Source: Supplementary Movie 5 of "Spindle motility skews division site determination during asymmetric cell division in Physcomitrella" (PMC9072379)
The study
The authors reduce the microtubule-associated protein TPX2 in the moss Physcomitrium patens (Physcomitrella) and film living cells to study the spindle and the placement of the division site.

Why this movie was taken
To view actin and microtubules together during the first asymmetric division of the gametophore (leafy shoot) initial cell. Left block: three wild-type cells. Right block: three TPX2-5 HM1 cells (TPX2-5 expression reduced, TPX2-1 to -4 carrying frameshifts). Green is Citrine-F-tractin (actin); some of its cytoplasmic signal may be unbound probe. Magenta is mCherry-tubulin (microtubules) in wild type; in HM1 it is tubulin plus histone H2B-RFP (chromosomes, the brighter of the two). Top row: maximum projection of actin with one magenta plane (Z5). Middle row: both in plane Z5. Bottom row: actin alone, Z5, grey. Z-stacks of 20 µm in 2.5 µm steps, every 5 min; printed clock 0 to 65 min. Some panels are black by the last frame, presumably because those recordings are shorter. Scale bar 10 µm.

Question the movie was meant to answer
How is actin distributed in the cortex and cytoplasm through this division, and does it differ between wild type and mutant?

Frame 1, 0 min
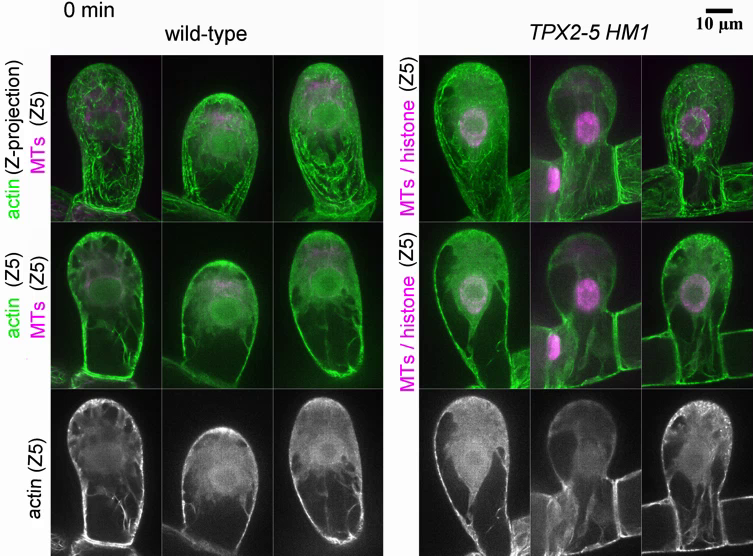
The gametophore initial is a bulging cell on a moss filament that divides asymmetrically into an apical and a basal daughter, founding the leafy shoot. From other work, this early bud division proceeds without a preprophase band, and a transient cytoplasmic microtubule cloud on one side of the nucleus sets the first spindle axis [PMC7961494]. A phragmoplast then builds the new wall. TPX2 promotes spindle microtubule assembly, so the comparison probes whether actin, which could hold or pull the spindle, is arranged differently when TPX2 is depleted.

All six cells are still before nuclear envelope breakdown, each with a rounded, intact nucleus. In wild type tubulin is excluded from the nucleus, and in the middle and right cells it gathers just apical to it, probably that prophase cloud. In HM1, histone fills the nucleus around a dimmer centre, clearest in the left and right cells and probably the nucleolus; it would mask weak tubulin nearby. The cells are already polarised: dense cytoplasm surrounds the nucleus and fills much of the apex, while vacuole occupies much of the base, crossed by cytoplasmic strands that may help position the nucleus. Actin lines the cortex in both genotypes, with long cables along the wild-type flanks and a finer apical mesh. Diffuse signal, even inside wild-type nuclei, is probably largely unbound probe. Cell-to-cell brightness differences preclude a genotype comparison yet.

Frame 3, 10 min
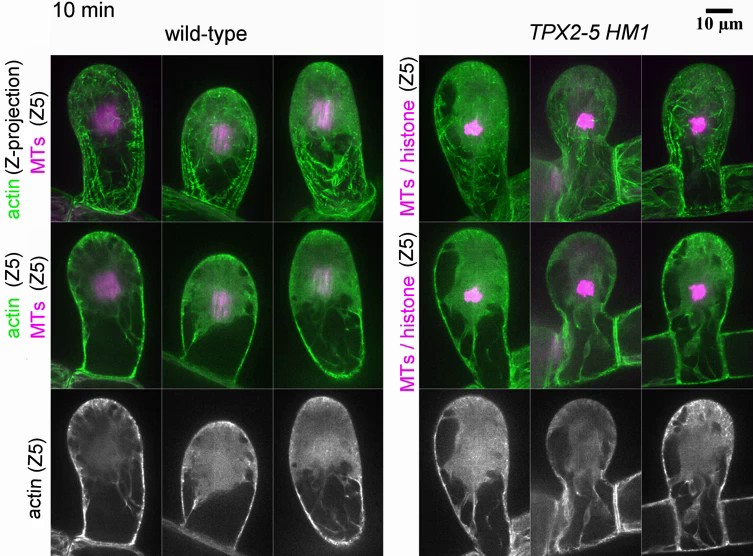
All six cells have entered mitosis. Their nuclei were still intact at 5 min, so envelope breakdown falls between 5 and 10 min; the shared timing probably reflects how the recordings were aligned. In wild type, tubulin now fills the former nuclear region, and the apical microtubule cloud of the middle and right cells is no longer distinct. Those two cells have spindles with fibres along the apical-basal axis, while the left cell's is still diffuse, perhaps less organised or tilted out of plane. In HM1, chromatin kept a dim centre, probably the nucleolus, through 5 min, then collapsed into a compact, irregular mass within about 2 µm of where the nucleus sat, consistent with prometaphase. Bright histone hides most of the spindle, so weak microtubule assembly cannot be judged.

Actin changes much less. Cortical cables, apical mesh and basal strands persist in both genotypes, with no obvious actin cage or band at the spindle. The nuclear outline has disappeared from the F-tractin haze, as expected when the envelope opens and unbound probe mixes. No consistent genotype difference in actin is evident.

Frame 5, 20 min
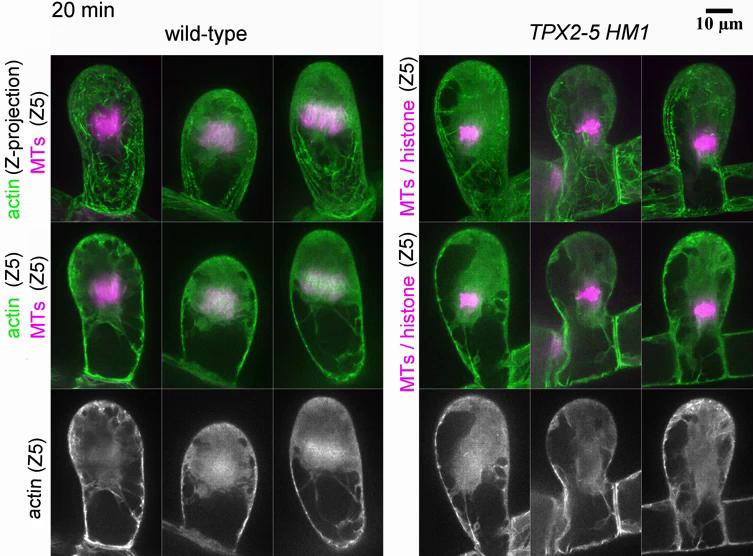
Wild-type cells are passing from spindle assembly into cytokinesis, while none of the HM1 cells shows separated chromosomes. The left wild-type cell has now organised its diffuse tubulin into a compact, fibrous spindle, so it was probably just running behind. In the right cell, the spindle has been replaced between 15 and 20 min by a broad, short array of axial microtubules, most likely an expanding phragmoplast. The middle cell seems to be starting the same transition, though no chromosome marker confirms anaphase.

In HM1, the middle cell's chromatin spread into a plate across the axis at 15 min, but by 20 min one arm juts sideways, so alignment is probably incomplete. A faint tubulin haze on both sides of the chromatin suggests a spindle is present. The right cell's chromatin has travelled about 7 µm toward the base since 10 min, against about 2 µm in the other two, suggesting a mitotic apparatus that is poorly held in place.

F-tractin concentrates in the right wild-type phragmoplast and, more diffusely, around the middle cell's array. This may be actin recruitment, but unbound probe in vacuole-free cytoplasm could contribute. Cortical actin persists in both genotypes; cables look fainter in these two wild-type cells, but the filament beside the middle one dims too. No distinct cable or cap accompanies the HM1 displacement, though finer pulling filaments could be missed.

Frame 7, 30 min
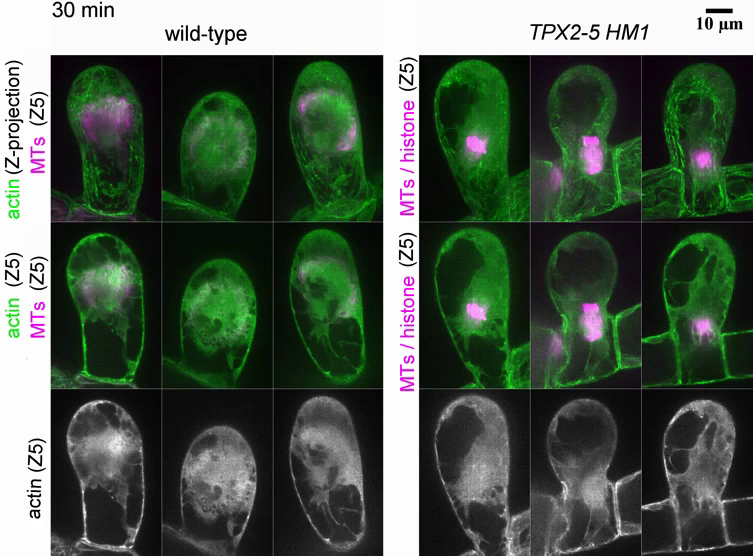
The wild-type cells are building their new walls, while the HM1 spindles have slid farther toward the base. In the right wild-type cell, microtubules have left the phragmoplast centre and remain at two oblique edges near the flanks, as expected for centrifugal expansion. The middle cell follows, and the left passed from spindle to a broad phragmoplast between 20 and 25 min. F-tractin brightened in the left cell's midzone by 25 min, supporting actin recruitment there, although unbound probe still contributes.

In HM1, the middle cell's chromatin moved about 6 µm into the neck by 25 min, before a long axial barrel appeared by 30 min, capped apically by compact chromatin. This is probably anaphase or early telophase, so displacement preceded separation. The other two retain one mass, now 4–6 µm more basal than at 20 min, suggesting delayed mitosis. Vacuole takes over most of the middle apex and enlarges on one side of the other two as cytoplasm gathers lower down. The fibres directly beneath the right cell's chromatin contain tubulin, so they are probably spindle microtubules; actin strands continue past them to the base. Those strands could pull the spindle, or merely line cytoplasmic strands.

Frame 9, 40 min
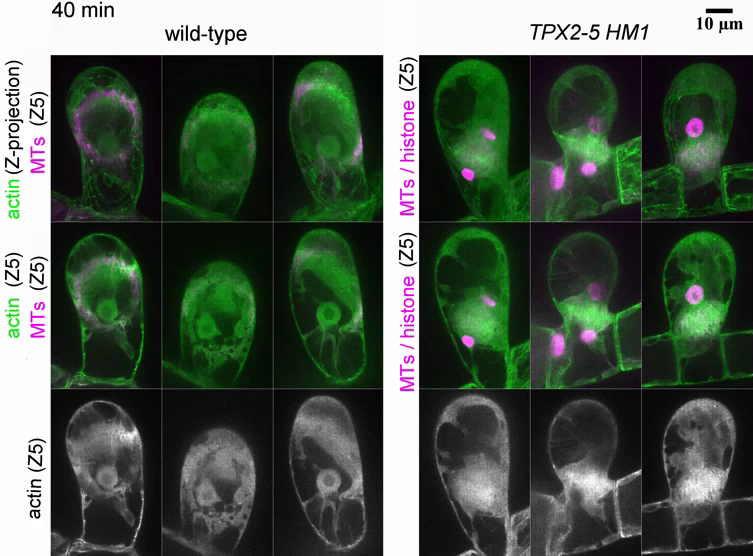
All three HM1 cells now have phragmoplasts, while wild-type cells finish expanding theirs and re-form nuclei. In HM1, the middle cell's chromatin lies at both ends of its former barrel by 35 min, confirming late anaphase or telophase. The right cell segregates between 30 and 35 min and the left only after 35, along an oblique axis. The right cell's apical chromatin then rounds into a nucleus with a central gap, probably the nucleolus; its sister is not seen in this plane. Segregation therefore looks delayed but not blocked by TPX2 depletion, and phragmoplasts form lower in the cell, near the neck or base, where the chromatin had drifted.

F-tractin accumulates strongly between the HM1 sister chromatin sets, with fibrous texture in the right cell, so actin recruitment to the phragmoplast probably survives TPX2 depletion, although unbound probe contributes. In the middle cell actin already reaches one flank as a narrow bright tip. In wild type, microtubules persist at the phragmoplast's outer edges and an actin band follows the apical edge, narrowing in the left cell to a patch at the flank; it may guide attachment. Flank actin cables have meanwhile thinned in all three wild-type cells and in the left and right HM1 cells. Basal daughter nuclei have re-formed; in the right wild-type cell, strands run from that nucleus toward the base.

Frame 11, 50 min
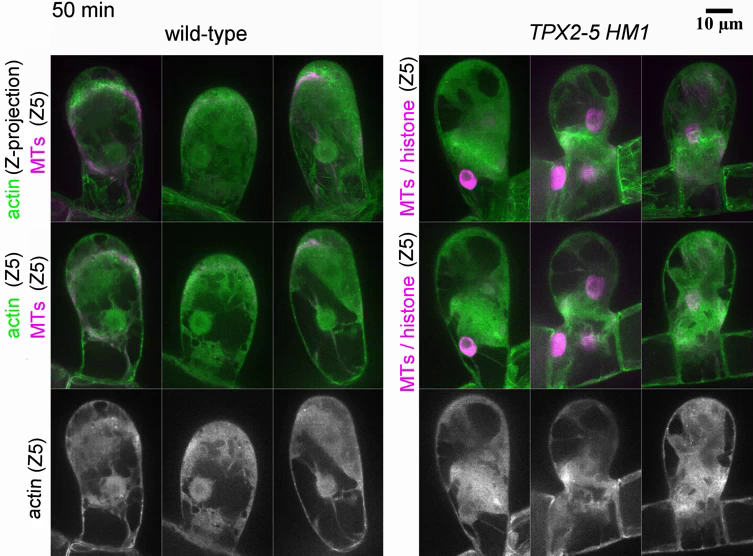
Both genotypes are finishing cytokinesis and returning toward interphase, with HM1 still behind. In the right wild-type cell, microtubules at the basal flank fade at 45 min and are nearly gone by 50, while the apical-side edge persists; probably one margin reached the cortex and disassembled first. The left cell's ring also breaks into fading remnants. Its actin patch weakens in the single plane, but the whole-cell projection still shows a strong apical actin band, so the edge has probably moved to another depth rather than lost its actin. Basal nuclei now sit in enlarging vacuole, held by radiating strands that could position them.

The HM1 phragmoplasts expand outward too: microtubules clear from the centre toward both flanks in the middle cell by 45 min and the right by 50. In the middle cell F-tractin stays brightest at the flank beside this tubulin, while the midzone dims to a thin line across the neck, perhaps the new wall. In the left cell an oblique actin line already crosses the midzone in the projection at 45 min, probably the growing plate, and brightens at its basal end by 50. That cell's basal chromatin swells into a nucleus with a nucleolar gap, and the middle cell's apical nucleus enlarges; fainter sisters may be leaving the plane. Actin recruitment therefore looks broadly similar in the two genotypes; what differs is the more basal division site.

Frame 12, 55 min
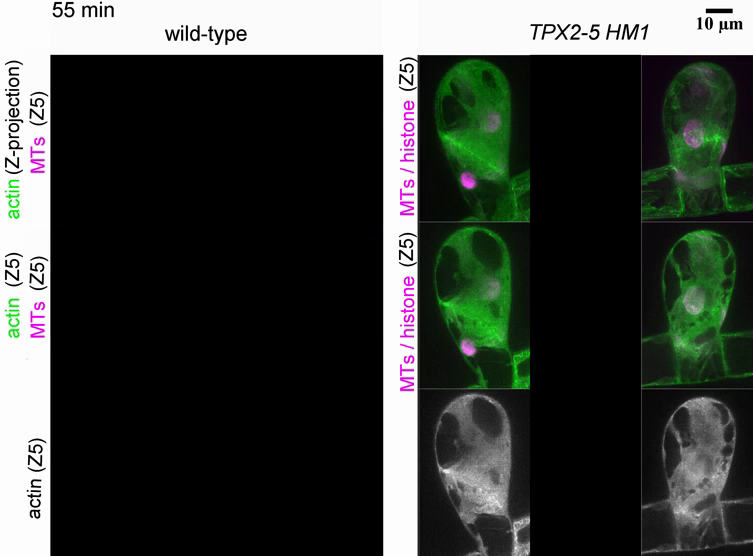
The left HM1 cell is bringing its division plate to the cell surface. The oblique actin line present since 45 min now runs from flank to flank between the sister nuclei, with a new bright focus where it meets the flank on the apical side and an older one at its basal end. Tubulin persists at both ends while the plate's middle has little, so the foci probably mark the last phragmoplast edges reaching the cortex. In other moss cells actin bridges the phragmoplast edge and the cortex and helps guide expansion [PMC4171706]. Such a focus argues against simple accumulation of unbound probe, although the haze still contributes. The apical sister nucleus is clearer, so it was probably just out of plane; a focal shift may also explain why the basal nucleus loses its nucleolar gap.

In the right HM1 cell, the apical nucleus has grown large, rounded and patchy, consistent with decondensing chromatin, though focus may contribute. An actin line runs from beside it to the flank. Tubulin remains at that flank and, opposite and lower, at the neck, so its plate is probably oblique too. TPX2-depleted cells thus still seem able to focus actin at a plate's attachment. The wild-type and middle HM1 recordings have ended, so no matched comparison is possible now.

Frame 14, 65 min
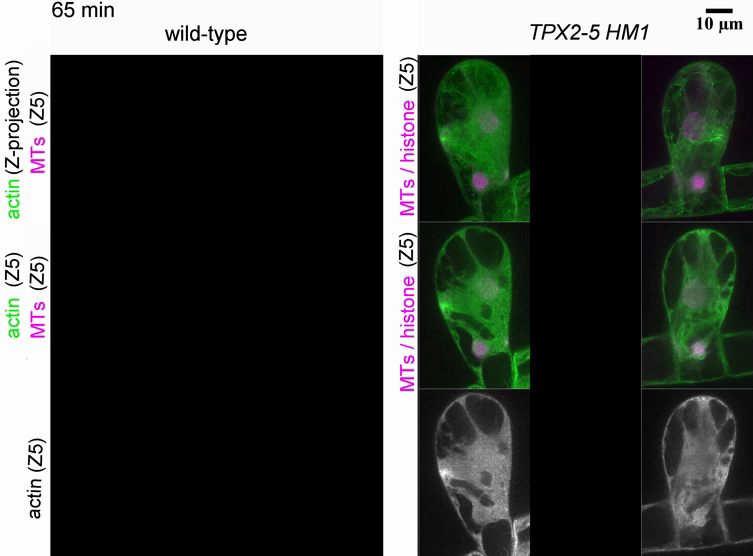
The two remaining HM1 cells are leaving cytokinesis and rebuilding interphase cytoplasm around paired nuclei. In the left cell, the F-tractin line along the division plate fades by 60 min and is indistinct by 65, while actin persists at its flank ends, with a little tubulin still beside it. Actin is therefore probably lost from the finished centre of the plate first and retained where phragmoplast edges still meet the cortex. Small vacuoles now lie between the sisters, and the apical vacuole has expanded, squeezing cytoplasm into a thin strand. The basal nucleus regains its nucleolar gap at 60 min, supporting a focal shift, and by 65 it has moved about 4 µm inward from the flank since 55, perhaps repositioned by strands or vacuole growth.

In the right cell, the missing basal sister appears in the neck, faint at 60 and bright at 65 min, about 20 µm from the apical nucleus, confirming two daughter nuclei. Tubulin has gone from the flank beside the apical nucleus but a faint remnant stays at the neck flank, so the phragmoplast is almost dismantled, while some plate actin persists. The apical nuclei have enlarged since 55 min, from about 7 to 8 µm in the left cell and 9 to 10 µm in the right, where histone also dims, perhaps through decondensation, though focus contributes. Division thus nears completion without TPX2's normal level, with no evident actin defect.

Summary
The gametophore initial divides asymmetrically by placing its spindle in apical cytoplasm and then building a wall outward with a phragmoplast. At 0 min all six nuclei were intact, and two wild-type cells had a clear apical microtubule cloud. Envelopes opened between 5 and 10 min. Wild-type spindles gave way to phragmoplasts from 15–20 min in the right cell to 20–25 min in the left. These expanded to the flanks, and by 50 min microtubules survived mainly at the apical edges as basal nuclei re-formed. In HM1, chromatin stayed in one mass longer and slid toward the base, about 7 µm in the right cell from 10 to 20 min. Segregation came between 25 and 40 min, so phragmoplasts formed near the neck or base, then expanded to the flanks. Both genotypes accumulated F-tractin in the phragmoplast and at its edges near the flank. The two HM1 cells still recorded had paired nuclei by 65 min. TPX2 depletion thus delayed and displaced the division without blocking it.

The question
Partly answered. Actin forms cortical cables and an apical mesh, fine strands in the cytoplasm crossing the vacuole, and little distinct structure around the spindle (0–20 min). It then concentrates in the phragmoplast (20–40 min), forms a line along the plate (left HM1 from 45 min) and focuses where phragmoplast edges meet the flank (left wild-type and middle HM1 cells at 40 min, left HM1 by 55). I see no consistent genotype difference in this pattern; what shifts is its position and timing, following the later, more basal division. Three cells each, uneven brightness, unbound probe, 5-min sampling and unmatched late recordings leave subtle differences open. The movie shows where actin is, and cannot show whether actin moves the spindle.

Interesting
Cortical cables thin as cytokinesis proceeds. From 20 to 40 min flank cable contrast falls by about half in the left wild-type and the left and right HM1 cells, while filament cells beside them lose at most about a quarter, which argues against bleaching alone. The middle wild-type cell is less clear because its neighbour dims too. Actin may be redeployed to the phragmoplast. Moderate confidence; quantify whole-cell stacks with a second actin probe.

In HM1, vacuole takes over apical space as chromatin descends. Vacuole growth could push the spindle, or fill space as cytoplasm is drawn basally by actin. The association is fairly clear, the cause unknown here. A review of other work reports that disrupting actin compensates the spindle-position defect [PMC7961494], and in the study's Supplementary Movie 3 the one latrunculin A-treated HM cell kept its metaphase spindle within about 2 µm while the untreated one moved about 10 µm basally. Track tonoplast and spindle together, with and without latrunculin, to see whether both movements stop.

Actin foci at HM1 flanks coincide with the last phragmoplast tubulin (middle cell 45–50 min, left cell 55–65 min) and outlast the actin line on the left cell's plate. The left wild-type actin band is likewise still strong in projection at 50 min. Late actin may help attach or mature the junction. Low confidence, from few cells; image plate and plasma-membrane markers with actin, then depolymerise actin locally or late.

